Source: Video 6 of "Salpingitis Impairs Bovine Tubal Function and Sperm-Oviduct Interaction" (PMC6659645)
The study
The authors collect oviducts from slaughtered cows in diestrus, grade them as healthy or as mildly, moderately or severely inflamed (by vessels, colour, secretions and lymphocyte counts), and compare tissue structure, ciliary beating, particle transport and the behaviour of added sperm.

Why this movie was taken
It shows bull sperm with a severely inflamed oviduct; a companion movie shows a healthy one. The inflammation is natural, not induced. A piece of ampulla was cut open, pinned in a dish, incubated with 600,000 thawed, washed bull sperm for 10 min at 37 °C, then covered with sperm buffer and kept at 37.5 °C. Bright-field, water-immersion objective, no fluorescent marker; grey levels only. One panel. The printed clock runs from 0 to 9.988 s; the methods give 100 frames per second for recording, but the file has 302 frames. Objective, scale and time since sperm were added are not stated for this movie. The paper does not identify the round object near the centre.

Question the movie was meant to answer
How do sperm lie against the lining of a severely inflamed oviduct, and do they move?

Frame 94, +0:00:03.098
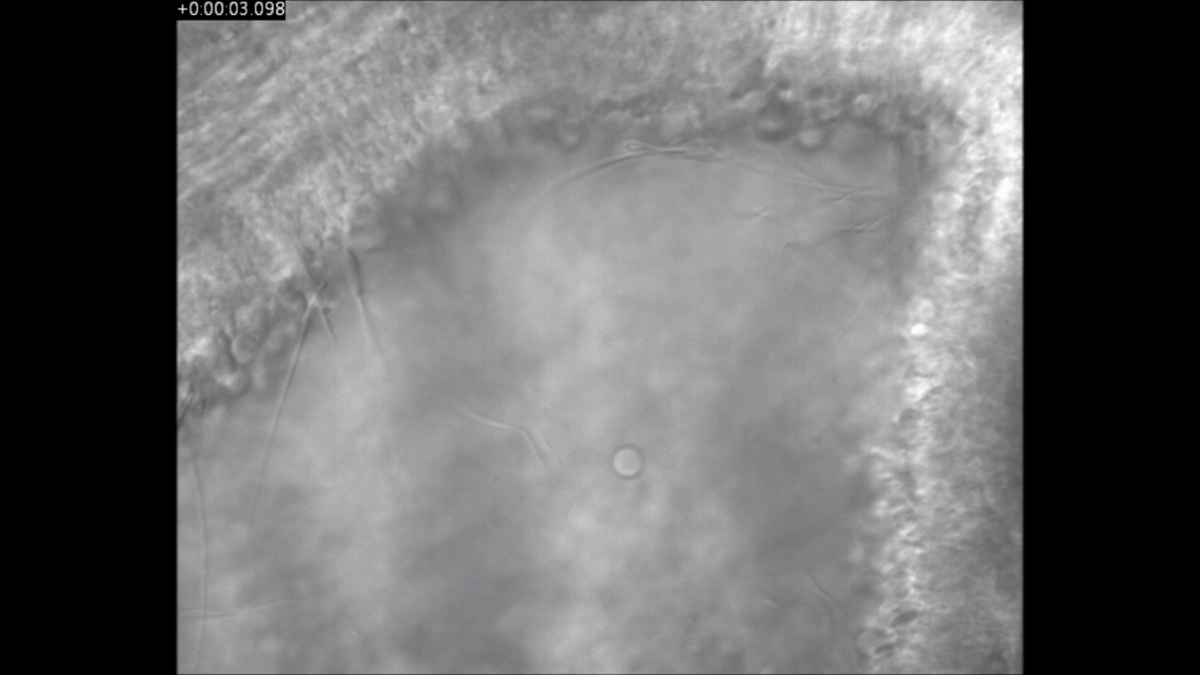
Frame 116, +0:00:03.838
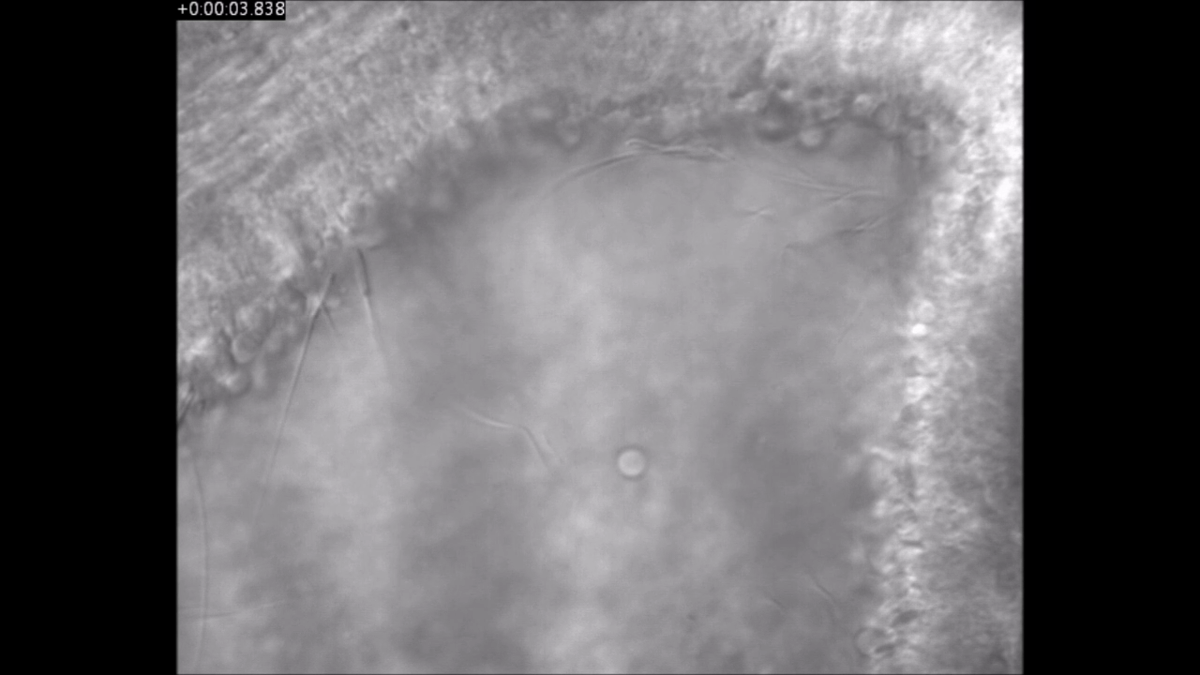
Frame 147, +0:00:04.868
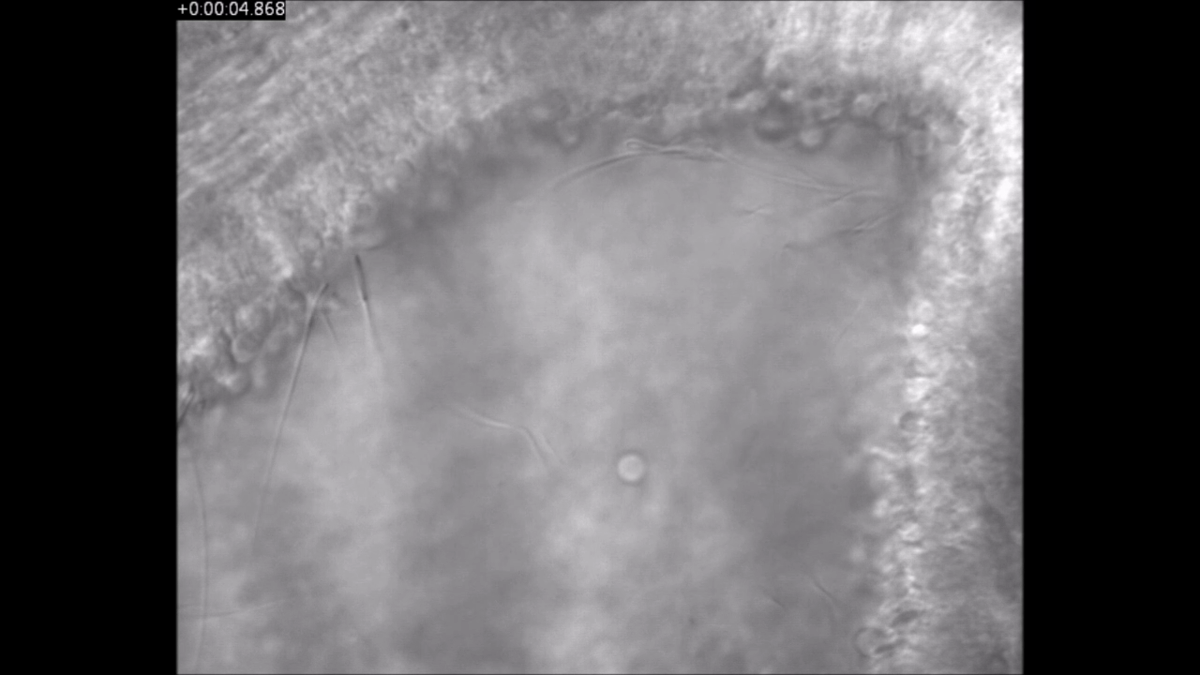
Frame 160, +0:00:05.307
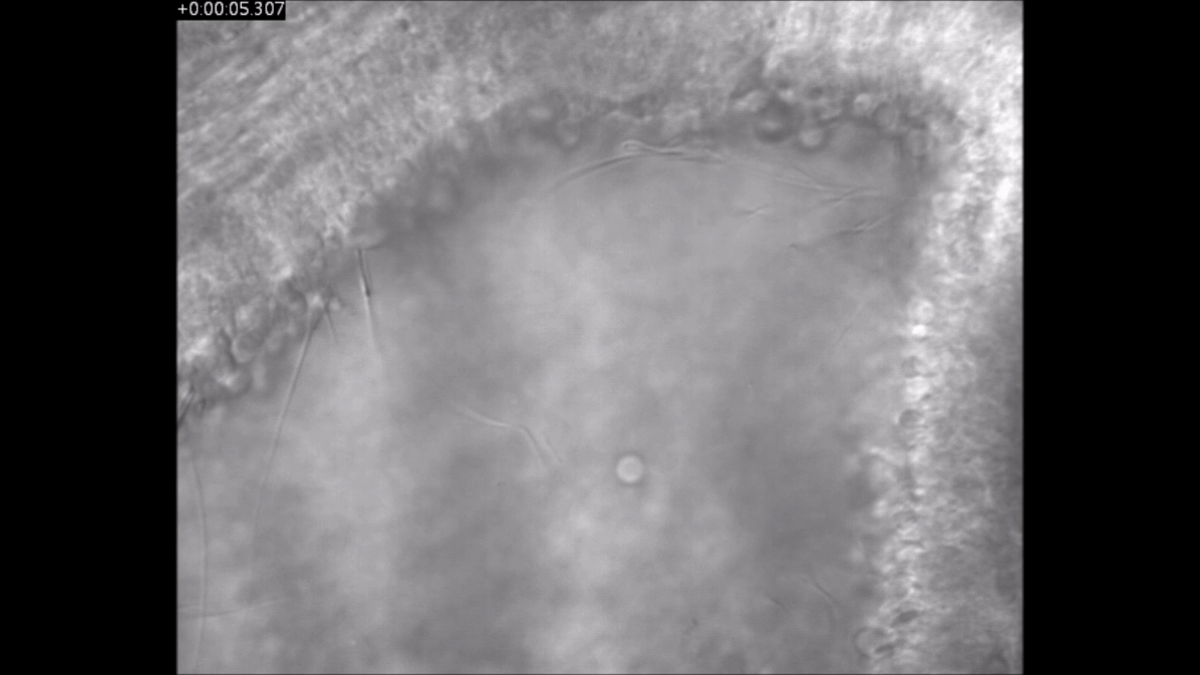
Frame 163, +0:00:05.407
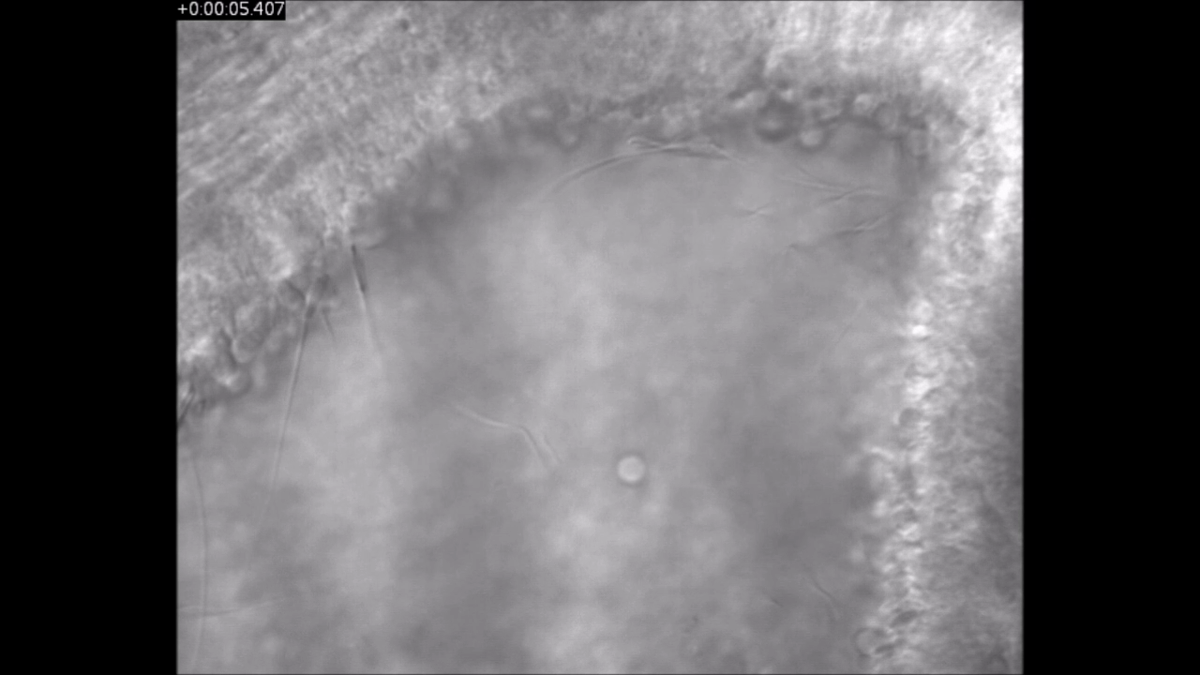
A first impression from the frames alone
Neighbouring ciliated patches keep different rates while nearby fluid only wanders. My notes read neighbouring cell-sized patches of the fold edge at different steady rates, about 4.7 and 6 per second, while the small dark particle just off that edge approaches, stalls, retreats and approaches again. Cilia that beat but are not coordinated would stir fluid rather than pump it (inference). This separates ciliary activity from ciliary usefulness: beat frequency could look acceptable while transport fails. Sparse cilia, viscous secretion or a dead-end pocket would give the same picture.

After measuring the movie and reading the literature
Ciliated patches beat differently but slow together
In one movie of an inflamed cow oviduct, small neighbouring patches of cilia beat at their own low rates, all 34 measured patch groups slowed within ten seconds, and five of seven debris particles near the facing fold drifted towards it.

Three things could not be tested: why the cilia slow, what drives the fluid, and whether cilia within a patch beat in step. The file has no temperature record, no depth and no second recording of this kind.

The question was whether cilia on an inflamed fold beat without coordination, so that they stir fluid instead of moving it.

The beat rates are real. The file shows about 30 frames per second with regular duplicates, so fast beating could look slow. I read the printed clock on every frame and used its uneven steps to separate true rates from aliases. On the right-hand fold the low rate won in 43 of 43 tiles: 4.7 and 6.0 Hz as the first reader wrote, and others from 2.8 to 7.3 Hz. Elsewhere a few sites remain ambiguous. The same method finds about 21 Hz in the healthy cilia movie.

Separate rates are not special to inflammation. The healthy movie has them as well, including seven patch groups near 5 Hz, so I do not claim a wider spread here. The paper already plots beat-rate variation rising with grade.

The patches are also not quite steady. All 34 independent patch groups, on both folds, were slower at the end than at the start, by 0.6 to 11.2% (median 5.6%); five regions could not be fitted and only 31 of 55 regions fell at every step. Three companion movies show nothing comparable. Something shared is the natural inference. Cooling or preparation is simplest, but heating to 37.5 C is described, the fall is uneven, and nasal cilia at room temperature averaged 12 Hz. At about 5 Hz against the paper's severe mean of about 15.6 Hz, the beat here is not an 'acceptable' rate with failed transport.

The fluid does more than wander. Of seven dark particles followed near that fold, five moved towards it, one moved away and one circled about 130 pixels off; one of the five then stalled short of the edge. Two bright tracks also ran backwards. This fits a weak current with an eddy, whether from cilia, convection or handling. A simulation gives swirls from sparse clusters beating in synchrony, so swirling alone does not prove lost coordination. Nor does drift towards a wall prove useful transport.

The observation is therefore partly right; the interpretation is not supported by this movie. What remains is a caution: beat rates in this recording were changing while it was filmed. A longer recording with logged dish temperature, alternating healthy and inflamed pieces, would decide.

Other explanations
1) Uncoordinated beating stirs but does not pump (first reader). FOR: different rates cannot stay in phase; one particle circles, one stalls, one recedes; the drift is towards the wall, not shown to be useful transport along the tube. AGAINST: 5 of 7 particles drift one way; healthy tissue has a mosaic too; this beat rate is not 'acceptable'. A published simulation makes swirls with sparse clusters beating in synchrony, so an eddy does not require different rates. About 0.15.
2) Low rates are aliases of 24-25 Hz. AGAINST: 43 of 43 tiles; the method finds about 21 Hz in healthy tissue; a slowing 24-25 Hz beat would make the folded rate rise. FOR: a few sites prefer high peaks. About 0.05 for the field.
3) Inflammation, mucus or cell damage slows cilia. FOR: the paper's trend; Fig. 5 deciliation and mucus. Does not predict a fall within seconds. About 0.3 as contributor.
4) Handling transient or energy/calcium decline: not excluded, about 0.25; allows an uneven fall.
5) Drift from convection, handling flow or settling: not excluded, about 0.4.
6) Brownian motion: unlikely for the five drifters, possible in the eddying particle.
7) Tissue or stage drift: excluded (0.05 px or less).

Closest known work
Nearest: PMC6659645 (source, opened): same system; variation of beat rate and of transport rises with grade. Left as new: only the patch map of this one recording and its joint slowing.
PMC12779159 (opened, passages): simulated airway-like clusters; sparse synchronous clusters give local swirls, denser ones directed flow; it cites work in which spatial disorder helps clearance. Differs: model, all clusters at one rate.
PMC8827335 (opened, passages): excised tracheas including cow, 10-15 Hz median rates, transport follows wave direction; stresses temperature control. Differs: healthy airway, area-averaged rate, no fall within seconds reported in what I read.
PMC8305583 (opened, passages): nasal cilia at room temperature 11.99 Hz (SD 3.34); changes over hours.
Abstract openings only: PMC9680496 (coordination review), PMC3651731 (progesterone lowers rate within 30 min in cows and mice), PMC5948789 (endometriosis). Five searches, a shallow check.

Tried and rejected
My first draft said the rate spread was wider in inflamed than healthy tissue. Withdrawn: different frequency bands had been used, and the healthy movie's 2-9 Hz patches have CV 0.36 (7 groups) against 0.28 here (34 groups). It also said six particles; these were track fragments of five. It said patches keep their rank order; at least one tile changes rank (6.15 to 5.70 Hz), so I now say only that rates stay similar. Proportionality of the fall to rate is not established (correlation -0.42; percentage fall varies with rate, r 0.32). A check used nominal times and was superseded; a check's 'zero significant pixels' is void (NaN threshold), replaced in a check and by a frame-shuffle null in the companion movies (0% above threshold). Peaks at 29-31 Hz are treated as aliases of slow motion. Pooled medians of a check's main-movie tracking are unused (sperm tails and other fixed structures contaminate it). Positive controls: tracker on beads, healthy 361 tracks, 42 px/s, order 0.94; severe 119 tracks, 19 px/s, 0.65. No micrometres: scale not stated. Missing controls: temperature log, within-patch phase, depth, a second severe sperm recording.

